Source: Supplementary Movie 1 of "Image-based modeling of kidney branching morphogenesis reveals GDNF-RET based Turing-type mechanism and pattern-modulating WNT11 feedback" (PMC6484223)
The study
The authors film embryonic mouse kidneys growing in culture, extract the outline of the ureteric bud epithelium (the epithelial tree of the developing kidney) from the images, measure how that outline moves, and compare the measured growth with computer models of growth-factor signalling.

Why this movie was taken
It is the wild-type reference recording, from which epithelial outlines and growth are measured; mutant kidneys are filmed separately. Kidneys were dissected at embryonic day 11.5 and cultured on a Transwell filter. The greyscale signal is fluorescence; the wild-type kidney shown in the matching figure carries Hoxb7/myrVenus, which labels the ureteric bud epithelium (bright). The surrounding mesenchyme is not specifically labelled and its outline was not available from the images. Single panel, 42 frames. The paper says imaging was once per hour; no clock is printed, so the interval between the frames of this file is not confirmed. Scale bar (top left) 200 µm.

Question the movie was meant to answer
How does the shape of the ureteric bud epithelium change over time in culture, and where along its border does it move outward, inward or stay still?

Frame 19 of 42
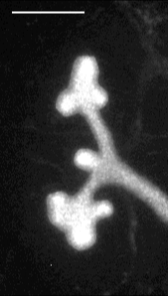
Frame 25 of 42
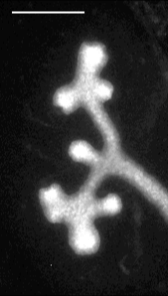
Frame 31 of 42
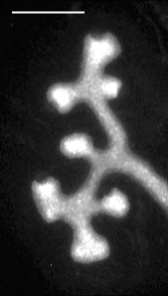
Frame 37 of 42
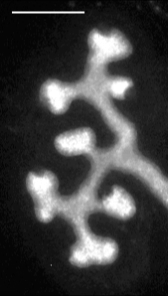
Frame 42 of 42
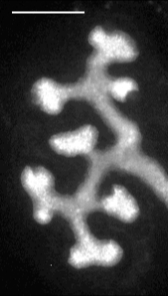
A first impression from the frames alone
The single junction appears to separate into two successive branch points. Seen: at frame 1 the ureter, upper trunk and lower trunk meet in one node beside the third lobe. By frames 37-42 the lower trunk and third lobe meet at one point. The upper trunk joins the ureter at another point farther toward the ureter side, with a short dim shared duct between them, roughly 40-60 µm by eye. The notes describe bending and shifting but not this change in the branching order. Known: branch points can move and remodel in cultured kidneys. Inference: a crowded node may resolve into ordered bifurcations by moving the upper trunk's insertion along the ureter or by growth of duct inside the node. Either would set which branches share a drainage duct. Buckling of the upper trunk against the ureter could imitate this in projection.

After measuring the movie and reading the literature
A kidney duct crossroads splits into two forks
In one cultured mouse kidney, a crossroads where four epithelial ducts met became two separate three-way forks joined by a new, narrower duct about 80 µm long, partly because the tissue between them stretched.

At the start of this wild-type recording the ureter, two trunks and a small third lobe leave one broad patch of epithelium. At the end there are two forks in series: the ureter meets the upper trunk, and a short dim duct leads to a second fork serving the third lobe and lower trunk. Two branch points are found in every frame from 23 to 42 at all ten settings, separating from about 10 to 80 µm. Because a fat single crossing can itself look split by up to 34 µm (60 synthetic images), the split is secure only from about frame 29. A measure without a skeleton agrees: the node narrows from 110 to 62 µm across the new duct while growing from 100 to 155 µm along it.

The first reader proposed either migration of the upper trunk along the ureter or growth inside the node. No 3D or cell-level test is possible here. Surface texture gives a mixed answer. Ureter tissue 40-60 µm beyond the fork moves outward as fast as the fork, 3.5-4.2 against 3.6 µm per frame, and the inner fork is static, so tissue between must stretch. But texture at the insertion moves at only about 40-50% of the insertion's speed, and in earlier frames ureter texture outran the node. Stretching therefore explains part of the opening; some displacement of the insertion through the tissue probably adds to it. Lengthening with narrowing would fit cell rearrangement filmed in ureteric trunks (PMC12710801), which is inference. Overlap in depth is not excluded, because the trunk bends beside its insertion late on.

How general is it? In this kidney one of three four-way nodes splits clearly; the lower one is borderline (38-41 µm) and the upper one does not. The FF mutant's three-lobed bud also resolves into two forks, 66 to 137 µm apart. The FGS mutant has no third lobe and keeps one fork. I had considered that branches swap partners, since a short opposite segment precedes the opening; the synthetic control explains that segment, so I drop the claim.

The source paper shows this kidney in Fig. 2a, Fig. 3d and Supplementary Fig. 4, where the split is visible but unmarked; the text mentions trifurcation then bifurcation. Its simulation leaves the crossing intact. The nearest known remodelling, node retraction (PMC4299504), shortens a stalk instead of opening one. This is a real but modest case of internode elongation in a single wild-type kidney, viewed in two dimensions.

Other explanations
(a) Insertion mainly migrates along the ureter: about 20%. For: it moves about twice as fast as tissue directly under it. Against: ureter tissue 40-60 µm away moves with it. The +/-19 µm windows at the insertion mix node, trunk and ureter, so the split between (a) and stretching is uncertain.
(b) Overlap or tilt of the upper trunk in projection: about 15%. For: local bend and bright patch beside the insertion at f38-42. Against: smooth separation before that, constant trunk length, open neck 56-62 µm wide. Needs a 3D stack.
(c) Skeleton artefact: about 3% for the late split (80 µm against a synthetic maximum of 34; notch widths agree); likely for the early opposite segment.
(d) Pull or growth from the ureter side stretching the node: compatible with the best explanation, not separable here.

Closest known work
PMC4299504 (passages read), nearest: node retraction in cultured kidneys. Same: branch points move in culture. Differs: there the stalk of a Y shortens until it is a V, seen mainly after about 5 days and not in the first 2 days on filters; here a crossing opens a new stalk within 42 frames.
PMC12710801 (passages read; preprint): ureteric trunks narrow 50% while elongating, by cell neighbour exchange. Differs: no change in branching order.
PMC3219680 (passages read): wild-type E11.5 cultures score 29% trifid branches at 24 h and 17% at 48 h. Differs: the passages do not follow single nodes.
Not opened: PMC4448276, PMC6115188, PMC4760680. Watanabe & Costantini 2004 known only by citation.
Left as new: following one ureter-junction crossing into two forks with lengths, widths and a texture-motion test.

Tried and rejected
Partner exchange between ducts (like a T1 transition): rejected as a claim. The early opposite segments (about 20 µm at ureter and lower nodes, 16 at upper) lie inside nodes with inscribed widths of 80-111 µm and match what one synthetic crossing gives; FF showed no such earlier state, and the upper node did not re-open clearly. Pure carriage of the insertion by ureter tissue: weakened by a check. Curvature notch tracking: ambiguous, replaced by notch distances. Lag-3 texture flow jumped sign; lags 1-2 used. Frame 22 misread by a spur at some settings. Whole-trunk buckling: arc/chord at most 1.033 in frames sampled, though a local bend exists. Searches for tube-junction sliding and resolving trifurcations returned nothing matching.

